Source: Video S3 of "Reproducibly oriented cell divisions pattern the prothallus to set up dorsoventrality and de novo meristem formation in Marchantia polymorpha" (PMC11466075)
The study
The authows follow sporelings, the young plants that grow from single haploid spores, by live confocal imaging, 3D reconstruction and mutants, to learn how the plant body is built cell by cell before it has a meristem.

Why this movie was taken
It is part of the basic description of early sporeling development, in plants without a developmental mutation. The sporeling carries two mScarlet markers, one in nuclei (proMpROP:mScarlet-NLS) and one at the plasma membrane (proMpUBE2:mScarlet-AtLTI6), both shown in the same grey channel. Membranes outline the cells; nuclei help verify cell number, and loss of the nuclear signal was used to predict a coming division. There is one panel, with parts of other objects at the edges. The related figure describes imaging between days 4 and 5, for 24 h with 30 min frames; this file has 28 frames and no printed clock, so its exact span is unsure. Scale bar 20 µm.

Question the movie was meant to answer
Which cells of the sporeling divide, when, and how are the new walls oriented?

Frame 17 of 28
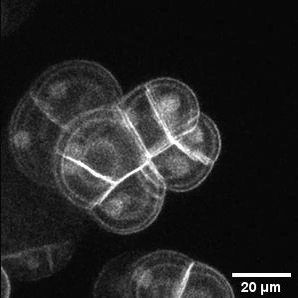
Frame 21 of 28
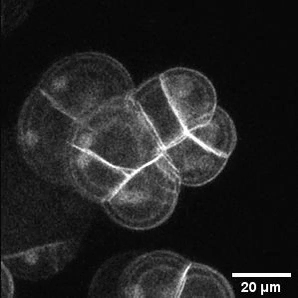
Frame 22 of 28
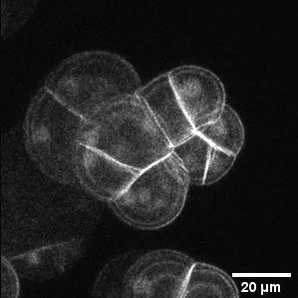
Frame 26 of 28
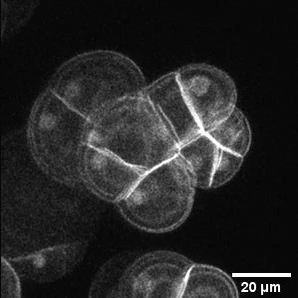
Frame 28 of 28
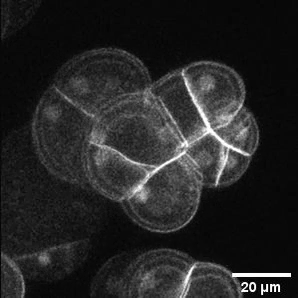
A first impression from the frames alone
A second NLS patch appears in the inner daughter of the former largest cell. Seen: from about frame 22 a soft NLS patch lies against the older cross partition, clearest in frames 26-28, while another patch stays at the far outer end of this cell next to the new wall. The earlier notes count one nucleus in this cell. Over the same period the upper inner cell across the partition loses its visible nucleus. Inference: the patch may be that missing nucleus lying under a slanting partition. It could also be a second nucleus from a division roughly parallel to the view, or cytoplasm packed beside a vacuole. A division parallel to the view would add a layer and change the cell count.

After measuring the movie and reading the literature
Neighbour's nucleus probably mimics a second nucleus
Late in the film a second nucleus seems to appear inside one cell of a young liverwort, but it is more likely the next-door cell's nucleus, seen through a slanting wall after the plantlet shifted.

Whether this nucleus belongs to one cell or its neighbour cannot be settled without the z-stack. What follows is the most likely reading of one event in one sporeling.

A young Marchantia disc is a cushion of rounded cells whose walls are seldom upright. Each cell here has several nested outlines, so a frame combines several optical planes, and a nucleus drawn inside an outline may belong to the cell beneath.

The first reader's patch is real. In 7 of 7 frames from 22 to 28 a compact signal lies beside the older partition and is the brightest point along that line; in the preceding frames 14-21 it is so in 0 of 8. The test is not specific, however: in frames 8-13, where ring outlines cross this area, it is positive in 6 of 6.

Its history points to the neighbour. The upper inner cell's nucleus approaches the partition in frames 15-19, reaching about 31 px from the four-way junction. In frame 22 the patch lies 32.5 px from the junction on the other side, while the upper inner cell has dimmed. Between these frames the sporeling shifts, and the partition dims and its lines separate, as expected of a wall tilted from edge-on. Giving the patch to the upper inner cell also restores one nucleus per cell: by eye, 7 of 7 other cells have their own.

The tilt is only partly supported. The deeper early-cell-mass region lags the plate in the expected direction, but by 0-6 px, while the nucleus would have shifted about 16 px. Movement within its own cell must supply the rest, and the crossing is hidden by the wall. A deeper cell's nucleus or cytoplasm beside a vacuole therefore remains possible, about 13% and 14%.

A division of the inner daughter is unlikely. Its nucleus stays at the outer end in 11 of 11 frames from 18 to 28. In its mother's division the nucleus was lost in frame 8, and two appeared beside a growing wall in frame 9. No such sequence precedes the patch, though a mitosis between frames is not strictly excluded.

Video S2, the only comparable movie opened, shows fanned, slanting partitions but no confirmed crossing. The paper prints this sporeling at t24 in Figure 1H without marking the patch, and uses nuclei to verify cell number. Day-6 flabella are 2-3 cells thick, but that is later. The finding is probably a viewing effect, useful as a caution when counting nuclei in projections.

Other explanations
1. Nucleus of a deeper pre-prothalloblast or early-cell-mass cell: about 13%. For: such cells lie beneath the plate; light already lies near this place in frames 8-13; parallax is too small to explain the shift alone. Against: it leaves the upper inner cell without a nucleus; identified early-cell-mass nuclei read 71-96 against 106-123 for the patch, though wall haze adds to the patch.
2. Cytoplasm beside a vacuole: about 14%. For: soft changing edge, haze along the wall in 23-25, and light in frames 8-13. Against: compact and rounded in frames 22, 27 and 28, and brightest point on its line in 7 of 7 frames.
3. Division of the inner daughter parallel to the view, or a second nucleus: about 4%. Against: its nucleus is present in 11 of 11 frames 18-28, whereas in the one division of its mother the nucleus is missing at frame 8 and two nuclei lie beside a growing wall at frame 9; the two signals are about 70 px apart and no new outline appears. Not excluded: a mitosis shorter than the frame interval.
4. Other: about 1%. Repeated frames and bleaching do not fit: all frame differences are non-zero and mean brightness is steady.

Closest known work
PMC11466075 (opened) is nearest: same movie, stage and markers, and it counts cells by nuclei; it does not discuss this patch. PMC13754033 (opened, selected passages): the spore nucleus moves to the cortex before the first asymmetric division; same species and nuclear movement, but a single spore before division. It cites Attrill et al. 2024 on the cytoskeletal basis, which I could not open. PMC10952768 (title and abstract only): membrane and nuclear marker lines in gemmae. What is left as new is only a caution for counting nuclei in projected frames, from one event.

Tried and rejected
Whole-frame registration was not used because the sporeling also turns. A fixed box left of the partition was confounded by ring outlines, with ratios of 1.65-1.97 in frames 8, 9, 11 and 12. The wall-subtracted search also gave left residuals of 10-34 in frames 8-21, overlapping 16-30 in frames 22-28, so only its positions are used, not its strength. Early-cell-mass lobe-edge and wall-end matching was inconsistent and was replaced by region registration with rotation, which gave a smaller lag of 0-6 px. Lower-cell nucleus values in a check are wall-contaminated. Literature searches found no report of this event.

